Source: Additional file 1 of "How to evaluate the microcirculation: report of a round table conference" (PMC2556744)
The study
A consensus report on how to record and score videos of the microcirculation, mainly under the tongue of critically ill patients, using hand-held orthogonal polarization spectral (OPS) or sidestream dark field (SDF) devices.

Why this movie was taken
It is the healthy-volunteer example among four clips scored with the proposed method; the other three are from patients with severe sepsis. It is a single greyscale view without dyes. Green light is absorbed by haemoglobin, so vessels are seen, dark, only where they contain red blood cells; vessel walls are not visualized. Vessels under 20 µm are classed as small (mostly capillaries), wider ones as large (mostly venules). Flow is scored by eye as absent, intermittent, sluggish or normal. The site is presumably sublingual, but the caption does not say so, nor which device was used. The frame is 720 × 576 pixels (PAL size); with 5× objectives PAL images cover about 0.98 × 0.73 mm (SDF) or 1.54 × 1.15 mm (OPS). No clock or scale bar is visible; the paper recommends 20 s clips.

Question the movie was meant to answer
How many small and large vessels are visible, and what type of flow does each vessel and each image quadrant have?

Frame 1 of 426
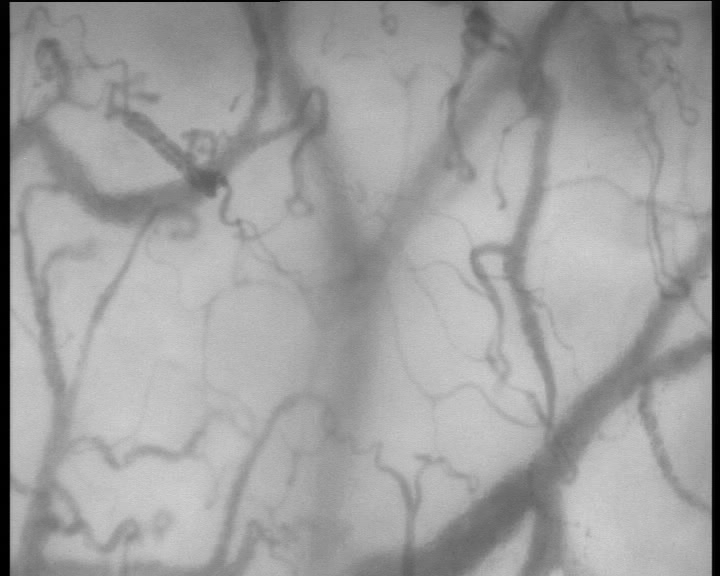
This is the terminal circulation of a mucosa, presumably under the tongue, where arterioles feed capillaries that exchange oxygen with the tissue and drain into converging venules. Haemoglobin supplies the contrast, so each dark line is a column of red cells, and a capillary carrying only plasma would be invisible. In health, arteriolar tone and the pressure drop across the bed normally keep red cells moving through most capillaries. In sepsis, other work finds fewer perfused small vessels and stopped or intermittent flow beside venules that still run. This volunteer's clip provides the healthy reference for scoring that difference.

Here red cells fill both classes of vessel. Fine capillaries, some looped or coiled toward the surface, lie among wide trunks, and several slender vessels meet at the flank of a large vessel that widens as branches join it, as expected of a collecting venule. A blurred Y-shaped trunk probably lies deeper, below the focal plane. The palest capillaries probably hold thin or sparse red-cell columns, though depth could also fade them. The side branch below the venule looks grainy, suggesting uneven red-cell packing or aggregates. Filling shows that red cells are present, but a still cannot show whether they move, so flow remains unscored.

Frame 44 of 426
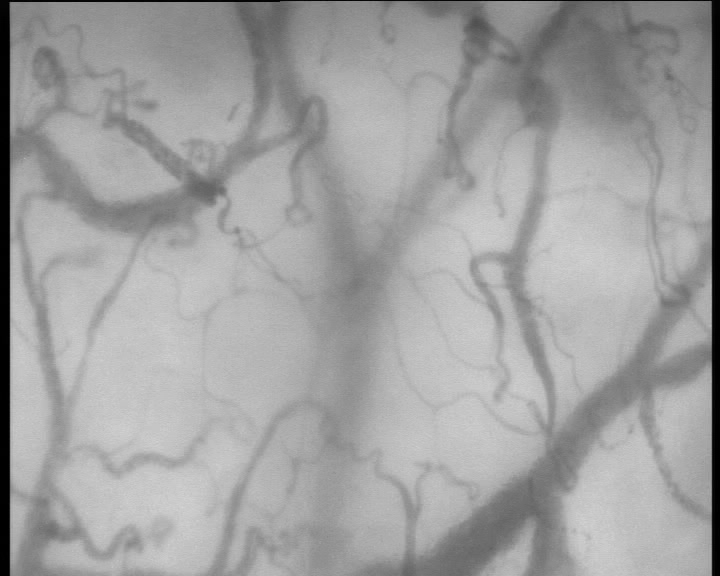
Red cells are flowing through much of this network, and the frame-to-frame travel of dense and pale stretches shows which way. In the right-hand vertical vessel, short breaks open at the thin end beside the large lower venule and move away from that venule into the wider stretch, about ten times in these 1.7 s. The vessel therefore begins at this taper and is probably a postcapillary vessel filled by fine capillaries; it does not drain into the venule it touches. The cells slow from about 0.6 to 0.3 mm/s as it widens (if the field is SDF-sized; about 1.6 times more if OPS), as expected when one flow fills a larger section. Their speed also rises and falls about once a second, probably with the heartbeat.

The straight vessel carries its mottled, then dense, then gapped column into the upper-left venule. The slender branch below that venule carries batches the other way, toward the left-edge vessel. The looped side branch empties into the vertical vessel. Faint streaming is detectable even in the evenly filled venules. No vessel visibly constricts or dilates.

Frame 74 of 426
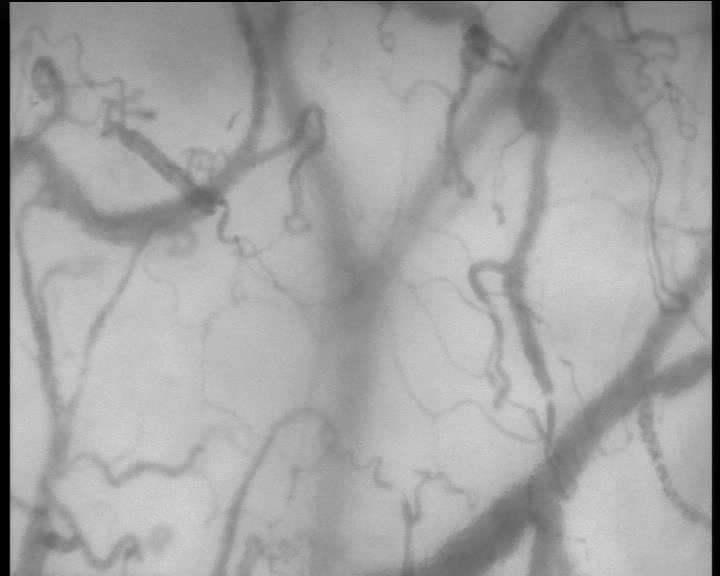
Red cells are leaving the taper of the right-hand vertical vessel and travelling away from the large lower venule. The column first empties at the tip; one frame later the break lies clear of the junction, and one frame after that it is farther still from the venule, while a dark segment of new cells has entered behind it. The gap advances at very roughly 0.7 mm/s (PAL rate, SDF-sized field). A gap that moves with the column is a pocket of plasma or a white cell, which lacks haemoglobin and would look equally clear. Narrowing of the wall at a fixed place would not travel.

The left arm of the forked vessel near the lower edge has also lost part of its column, and that break is moving toward the stem, so its arms probably collect blood into the stem. The thin capillary beside the vertical vessel passes fragments of a column toward that vessel. These breaks reflect uneven red-cell supply within continuing flow. The straight upper-left vessel keeps reshuffling its mottled cells, and the venules stay filled.

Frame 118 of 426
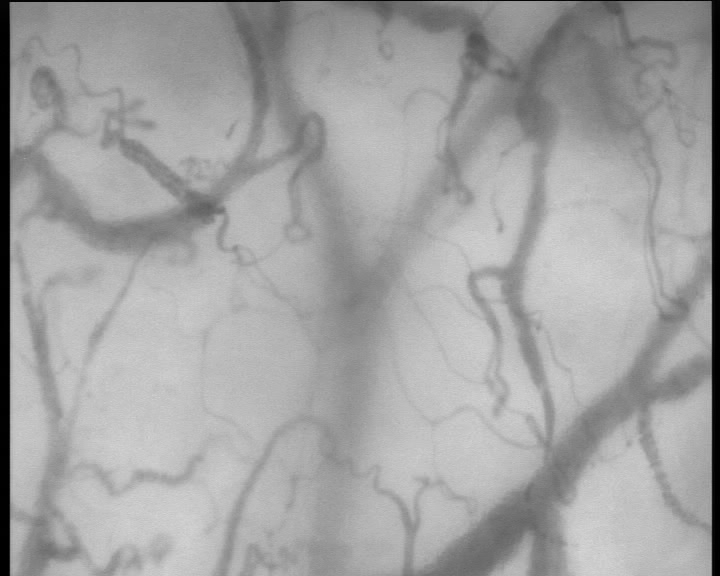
Red cells have refilled the columns that were broken in the last note, and the vertical vessel shows how: its gap was carried away from the large venule into the wider stretch while new cells entered the taper behind it. At least nine more gaps followed the same course in this interval, none lasting more than about three frames (0.12 s at PAL rate) near the taper, and the column is whole again now. Such frequent, moving breaks are plasma spaces or white cells within steady flow, not shutting down of the vessel.

The forked vessel regained its left arm as its gap passed down into the stem, and a longer stretch of the thin capillary beside the vertical vessel has reappeared. A dense batch ran down the slender branch below the upper-left venule, away from that venule. In the long left-edge vessel, pale stretches slide down toward their shared confluence, so the two probably form the roots of one collecting vessel. Red-cell supply therefore fluctuates locally, probably as cells divide unevenly at upstream branch points, while the venules stay filled.

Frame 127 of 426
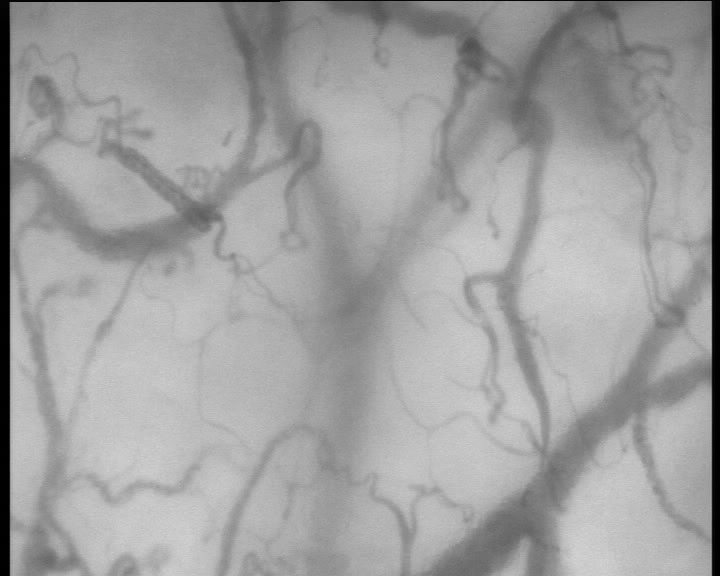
Red cells are still being carried through the small vessels, and two of them show opposite courses beside the same venule. In the straight vessel meeting the upper-left venule, a mottled column becomes densely packed from its far end, while the last pale gap shifts to the junction and then disappears. Cells move into the venule, at about 0.35 mm/s for an SDF-sized field, as expected of a tributary.

In the slender branch below that venule, a dense segment lies farther from the venule in each successive frame, heading for the confluence with the left-edge vessel. These cells are moving away from the venule, so the branch probably passes beneath it rather than draining into it, although its origin is hidden.

A central hairline capillary beside the looped side branch loses most of its column as a gap runs along it toward the loop, so its fading is a real, brief interruption in supply. The taper of the vertical vessel, by contrast, shows no clear gap in these nine frames. The large vessels remain filled.

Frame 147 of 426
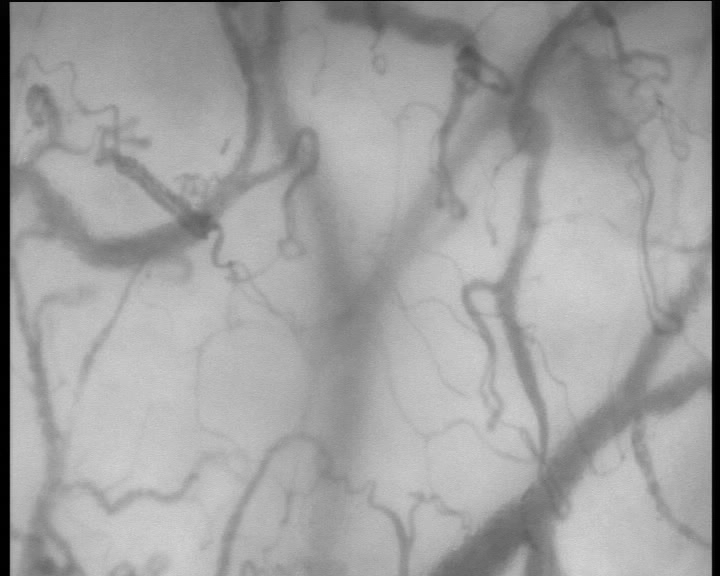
Red cells keep streaming through the small vessels, and the right-hand vertical vessel again receives them in broken batches. Its tip empties; two frames later two gaps lie along it with a plug of red cells between them, and both then move away from the large venule as fresh cells fill the taper behind. The episode clears the taper in under seven frames (about 0.3 s at PAL rate). Because the gaps travel with the plug, they are plasma spaces or white cells; a momentary narrowing of the wall would stay in place.

In the slender branch below the upper-left venule, two dense segments in succession run away from the venule at about 0.4 mm/s (SDF-sized field). The straight vessel alternates between dense and mottled columns and now shows a paler core, so its red-cell packing varies without stasis.

The central hairline capillary has refilled, so its earlier loss was a passing gap and not lasting loss of perfusion. The venules remain filled.

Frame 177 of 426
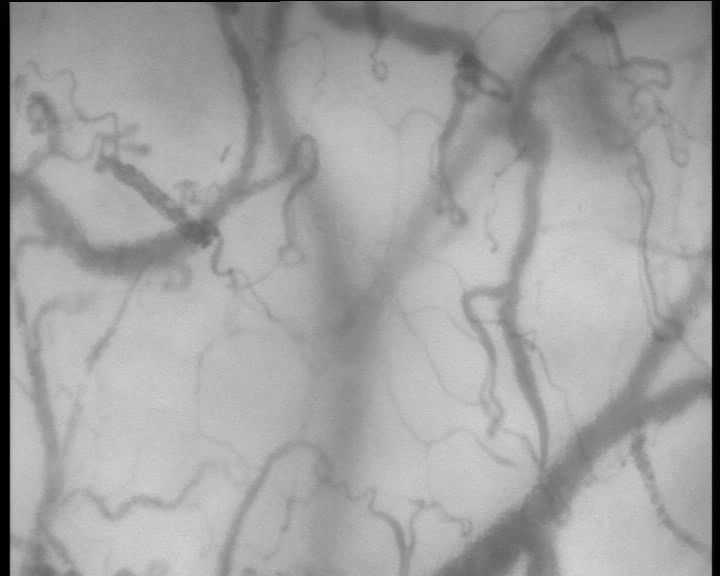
Red cells keep moving through the small vessels in trains of uneven density, and the straight vessel meeting the upper-left venule repeats its earlier filling sequence. Its column goes from mottled and pale-cored to densely packed along the far stretch, with pale patches remaining near the junction, and is then almost solid throughout. This second filling from the far end again fits drainage into the venule, and the pattern turns over within about five frames (0.2 s at PAL rate), too fast for stasis.

The branch below the large lower-right venule holds a beaded column, probably red-cell clusters separated by plasma, and the beads creep up into the venule at about 0.25 mm/s (SDF-sized field), the slowest of the vessels traced here. In the slender branch below the upper-left venule, dense segments with sharp leading ends run away from the venule, so its supply also comes in batches. Four more gaps leave the taper of the right-hand vertical vessel and travel away from the lower venule, and its column ends the interval continuous. The large vessels remain filled.

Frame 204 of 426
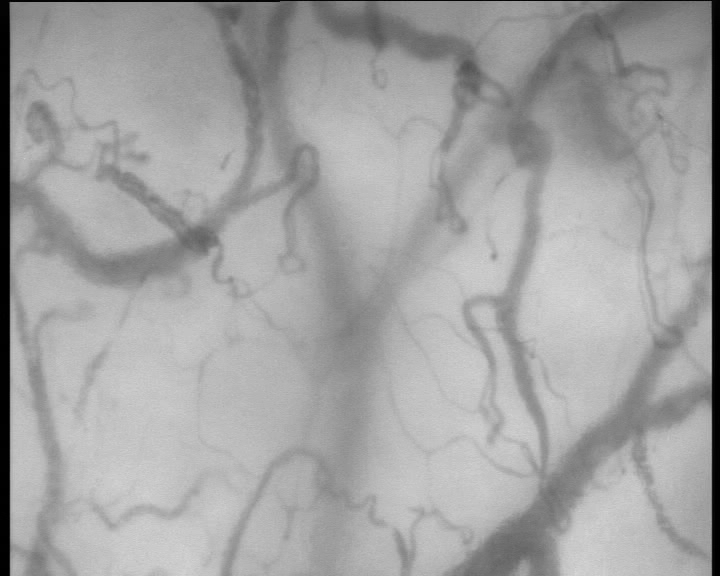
Red cells are travelling down the slender branch below the upper-left venule in separate batches, away from that venule and toward the left-edge vessel. The column is nearly continuous at first, then thins. A dense segment next appears close to the venule with a clear stretch ahead of it, and its sharp leading end advances steadily in every frame, at roughly 0.4 mm/s (PAL rate, SDF-sized field), until it lies far down the branch. A packed train behind a cell-free space is what a white cell produces when it moves more slowly than the red cells, which pile up behind it, as described in capillaries elsewhere (PMC5871877). No white cell is identified here, so uneven delivery from a branch point upstream remains possible.

The straight vessel continues to alternate between dense and pale-cored columns as its cells pass into the venule. Four short gaps leave the taper of the right-hand vertical vessel and move away from the lower venule, and its column ends continuous. The venules stay filled, showing no sustained loss of perfusion.

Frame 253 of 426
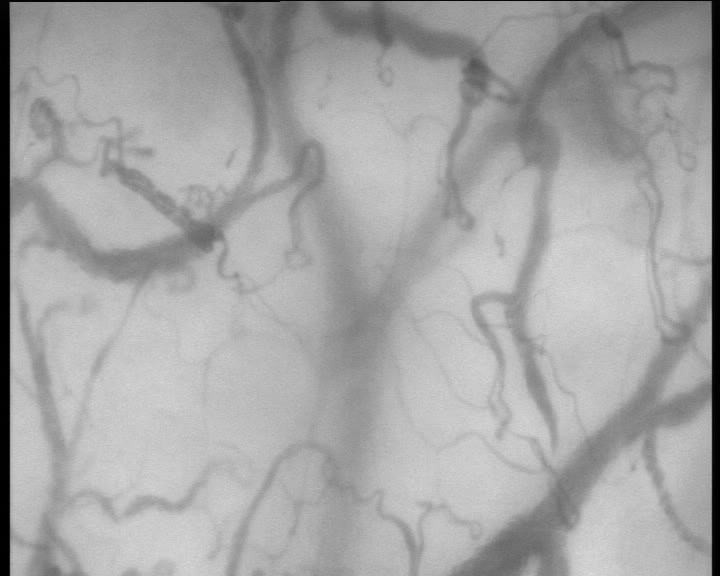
Red cells continue to reach the small vessels in uneven batches, and sparse segments refill quickly. The slender branch below the upper-left venule passes several more dense batches down to the left-edge vessel and ends nearly continuous. Beside the same venule's junction, a tiny capillary coil breaks into fragments and is fully outlined again within about six frames (0.25 s at PAL rate) while its neighbours stay sharp, so it lost and regained red cells. The branch below the lower-right venule alternates between beaded and smoother columns.

The right-hand vertical vessel sends about six gaps up its length, away from the lower venule. The last two are separate: one opens near the tip and moves off, the taper refills, and about 0.3 s after the first the tip is empty again. While it is empty, a fine capillary remains dark where it crosses the venule and hooks back toward the same tip. This hairpin probably feeds the vertical vessel, and gaps in the fine link leading into it appear at the taper about two frames later.

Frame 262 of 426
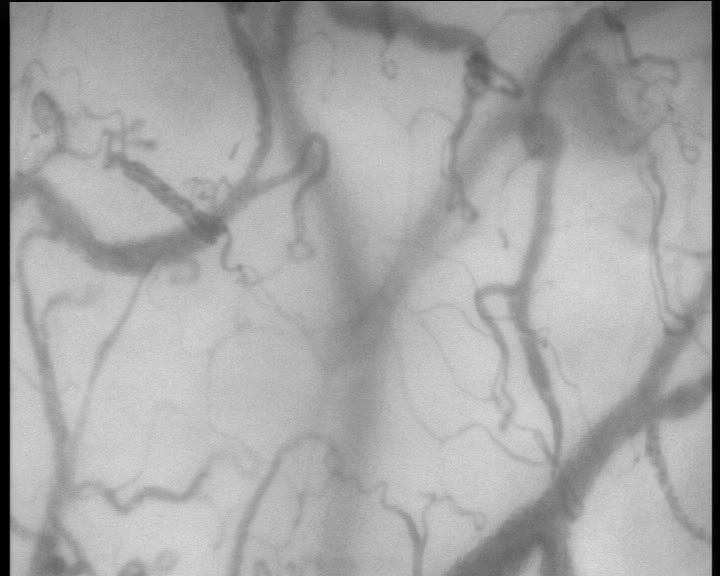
Red cells again fill the tip of the right-hand vertical vessel, so its latest gap was also brief. One frame after the tip was empty, cells have entered from the venule's edge and the gap lies farther along the vessel; the next frame it is farther still. Two more gaps follow the same course before the interval ends. The column is thin at the taper because the vessel starts there as a narrow channel and widens downstream. Fine capillaries meet at this point, including the hairpin that crosses the large venule, and together they probably supply it.

In the slender branch below the upper-left venule, a dense segment with a sharp far end moves away from the venule and is followed by a more even column, in keeping with successive batches. The straight vessel packs densely and then becomes streaked again. The zigzag capillary at lower left refills after a pale gap runs along it toward the collecting trunk at the left edge, so its fuller look reflects red cells rather than focus alone. The venules stay filled.

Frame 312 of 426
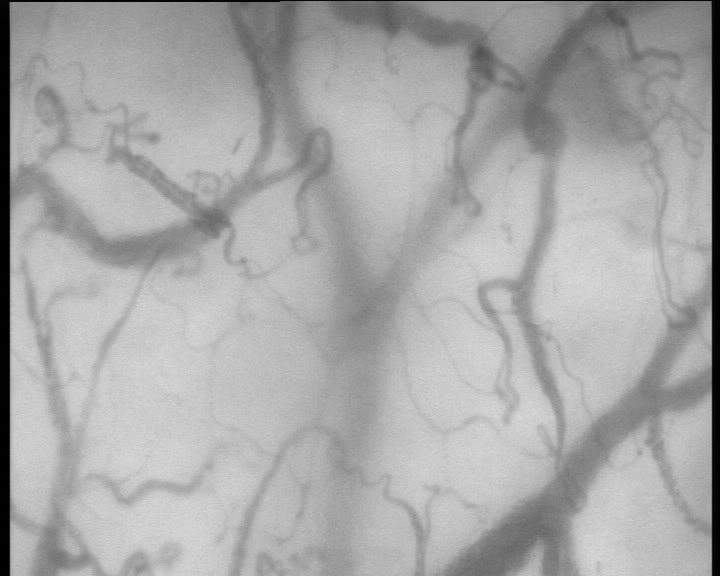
Red cells reach the straight upper-left vessel through fine feeders, and one of these now shows a clear break on the move. In the arching capillary at its far end, a gap enters at the top of the arch, runs along it with a long, dense train of red cells close behind, and reaches the straight vessel within about seven frames (0.3 s at PAL rate). The straight vessel shows a pale core with darker margins as the gap arrives. The arch therefore feeds this vessel, and its uneven delivery probably contributes to the mottling downstream. A packed train behind a clear space fits a slow white cell with red cells piled up behind it, though none is identified.

In the slender branch below the venule, two more dense batches travel away from the venule, and the column ends paler and more even.

Six short gaps leave the taper of the right-hand vertical vessel and move away from the lower venule, each followed at once by new red cells. Several hairline capillaries look more complete and the left-edge vessel less so, though focus may contribute. The venules stay filled.

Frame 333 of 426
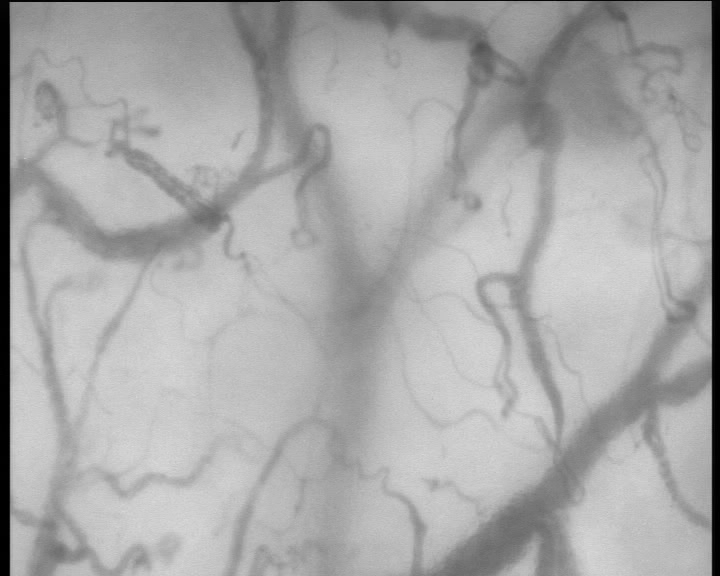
Red cells briefly stop entering the taper of the right-hand vertical vessel. The tip empties within three frames, then fresh cells enter behind the gap while it is carried away from the lower venule, and the taper is whole in four more (under 0.3 s at PAL rate). While the tip is empty, the fine capillary that crosses the venule and hooks back stays dark, so it is a separate channel. Three more gaps follow the same course.

The forked vessel near the lower edge shows its two arms emptying into one stem. A gap runs down the left arm to the junction, and as it passes only the right arm's stream continues into the stem, as a thin thread along one side. The left arm is full again within four frames, just as a gap empties the upright part of the right arm. Plasma spaces or white cells arriving separately in each arm explain this. The side-by-side streams also show that blood from the two arms does not mix at once.

The straight upper-left vessel stays mottled and the branch below the lower-right venule stays beaded, while the venules remain filled.

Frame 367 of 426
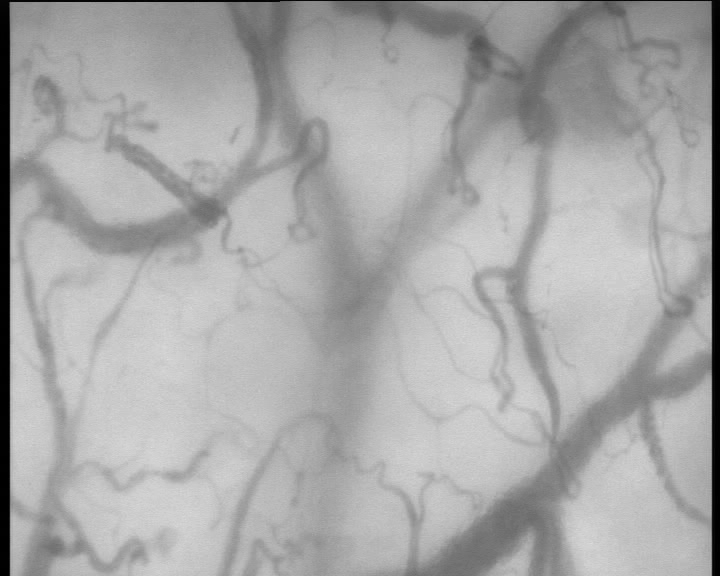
Red cells keep leaving the taper of the right-hand vertical vessel in an interrupted stream. Its tip empties and refills within five frames (about 0.2 s at PAL rate), and about five gaps in all pass along it, each moving away from the lower venule into the wider stretch. The pale notches seen where the vessel broadens are these gaps in transit. None stays in place, so nothing is held up at the narrow end, although white cells may be among the passing gaps. The column ends the interval continuous.

The cells are now moving about a third faster than at about 4–8 s, in nearly all the vessels traced, small and large alike. A shared change in driving pressure or a slight easing of the probe on the tissue could do this; the movie reports neither.

Beside the vertical vessel, the thin capillary shrinks to a short isolated segment, then lengthens and fades again, probably because only a few red cells pass through at a time. In the forked vessel, the right arm has refilled from its far end toward the stem. The straight upper-left vessel ends more densely packed than it began, and the venules stay filled.

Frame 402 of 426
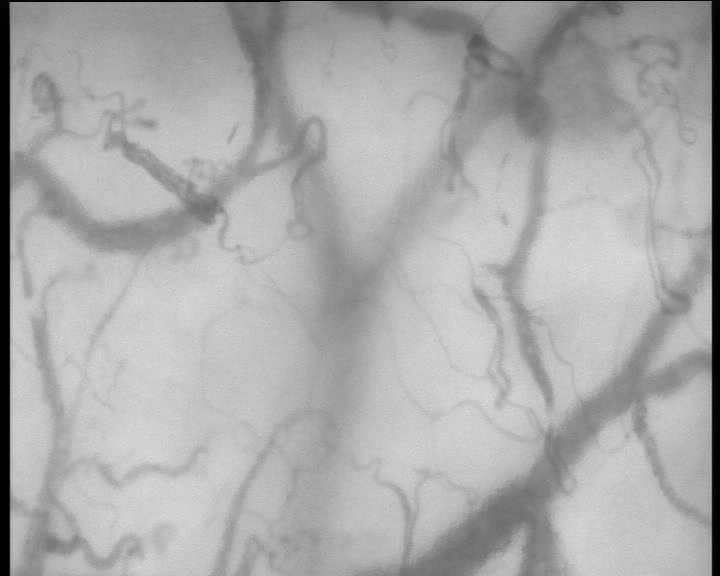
Red cells reach several small vessels with wider breaks during this interval, and every break traced is on the move. In the right-hand vertical vessel about seven gaps arise at the taper and travel away from the lower venule, each with red cells entering behind it. The notch and the clear gap seen six frames apart late in the interval are different gaps, with another between them.

In the last six frames, a gap passes along the looped side branch from its coiled lower end to the place where it joins the vertical vessel, so the loop loses its column there because it empties into that vessel and its supply was interrupted upstream. At the same time a short gap with sharp ends slides steadily down the left-edge vessel, toward the confluence with the slender branch, at about 0.4 mm/s (SDF-sized field). Both are plasma spaces or white cells carried by continuing flow.

The thin capillary beside the vertical vessel goes from a short fragment to a long thread, as more red cells run through it toward that vessel. The straight upper-left vessel remains mottled, and the venules stay filled.

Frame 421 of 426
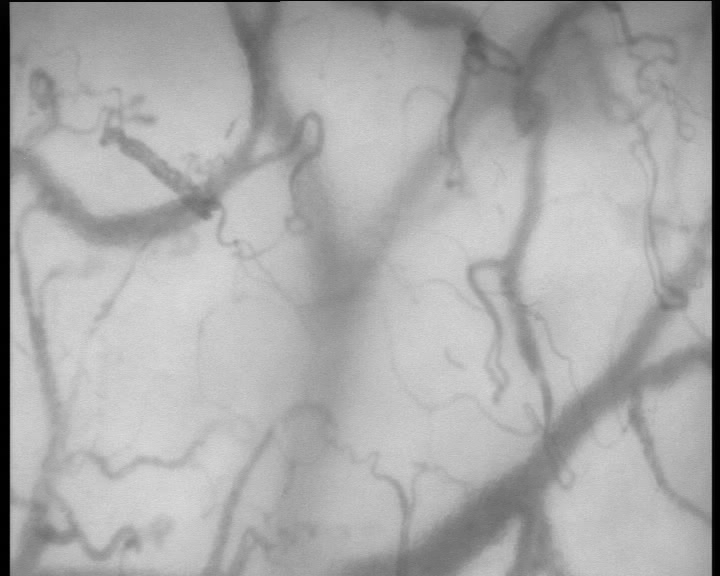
Red cells have refilled the breaks seen at the end of the last note, and the gaps themselves have been carried onward. The taper of the right-hand vertical vessel fills within three frames (about 0.12 s at PAL rate). Further gaps then start at its tip and move away from the lower venule; the notches where the vessel broadens are these gaps farther along. The looped side branch is whole again within six frames, and the sharp gap in the left-edge vessel has slid on down toward the confluence.

The central hairline capillary carries red cells in isolated short trains. Its column breaks up, and a fragment moves along it from frame to frame until it enters the coil of the looped side branch, with a longer fragment following. This capillary is therefore a feeder of the loop, thinly supplied but flowing. The slender branch below the upper-left venule ends with a dense segment and a sparse stretch beyond it.

Over roughly 17 s, no clearly visible small vessel stays empty and the venules remain filled, consistent with healthy perfusion.

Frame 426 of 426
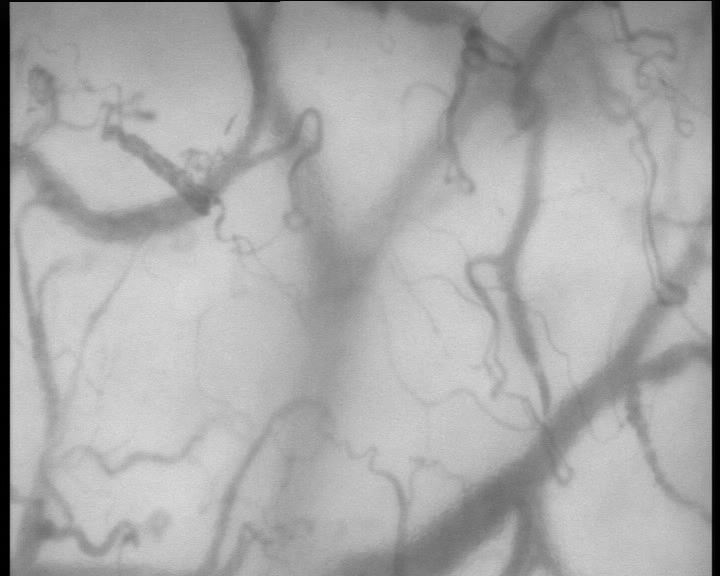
Red cells leave the taper of the right-hand vertical vessel in closely spaced batches, and consecutive frames show their direction. A notch left over in the wider stretch moves farther from the lower venule and fades while the column behind it stays continuous. A clear gap then opens near the tip, with newly arrived cells dark behind it, beside the venule. One frame later (0.04 s at PAL rate) this gap lies farther along the vessel, and a second gap has opened at the tip. The shift gives about 0.8 mm/s away from the venule if the field is SDF-sized, or about 1.3 mm/s if OPS-sized. Moving gaps mean plasma or white cells, not narrowing at a fixed spot.

Red cells also outline a fine link from the coil of the looped side branch to the taper. The loop itself flows up into the vertical vessel, so blood reaching the coil probably takes two parallel paths into that vessel. The slender branch below the upper-left venule loses its dense segment and refills evenly.

The clip ends with brief, local supply gaps and no lasting stoppage, consistent with continuous perfusion.

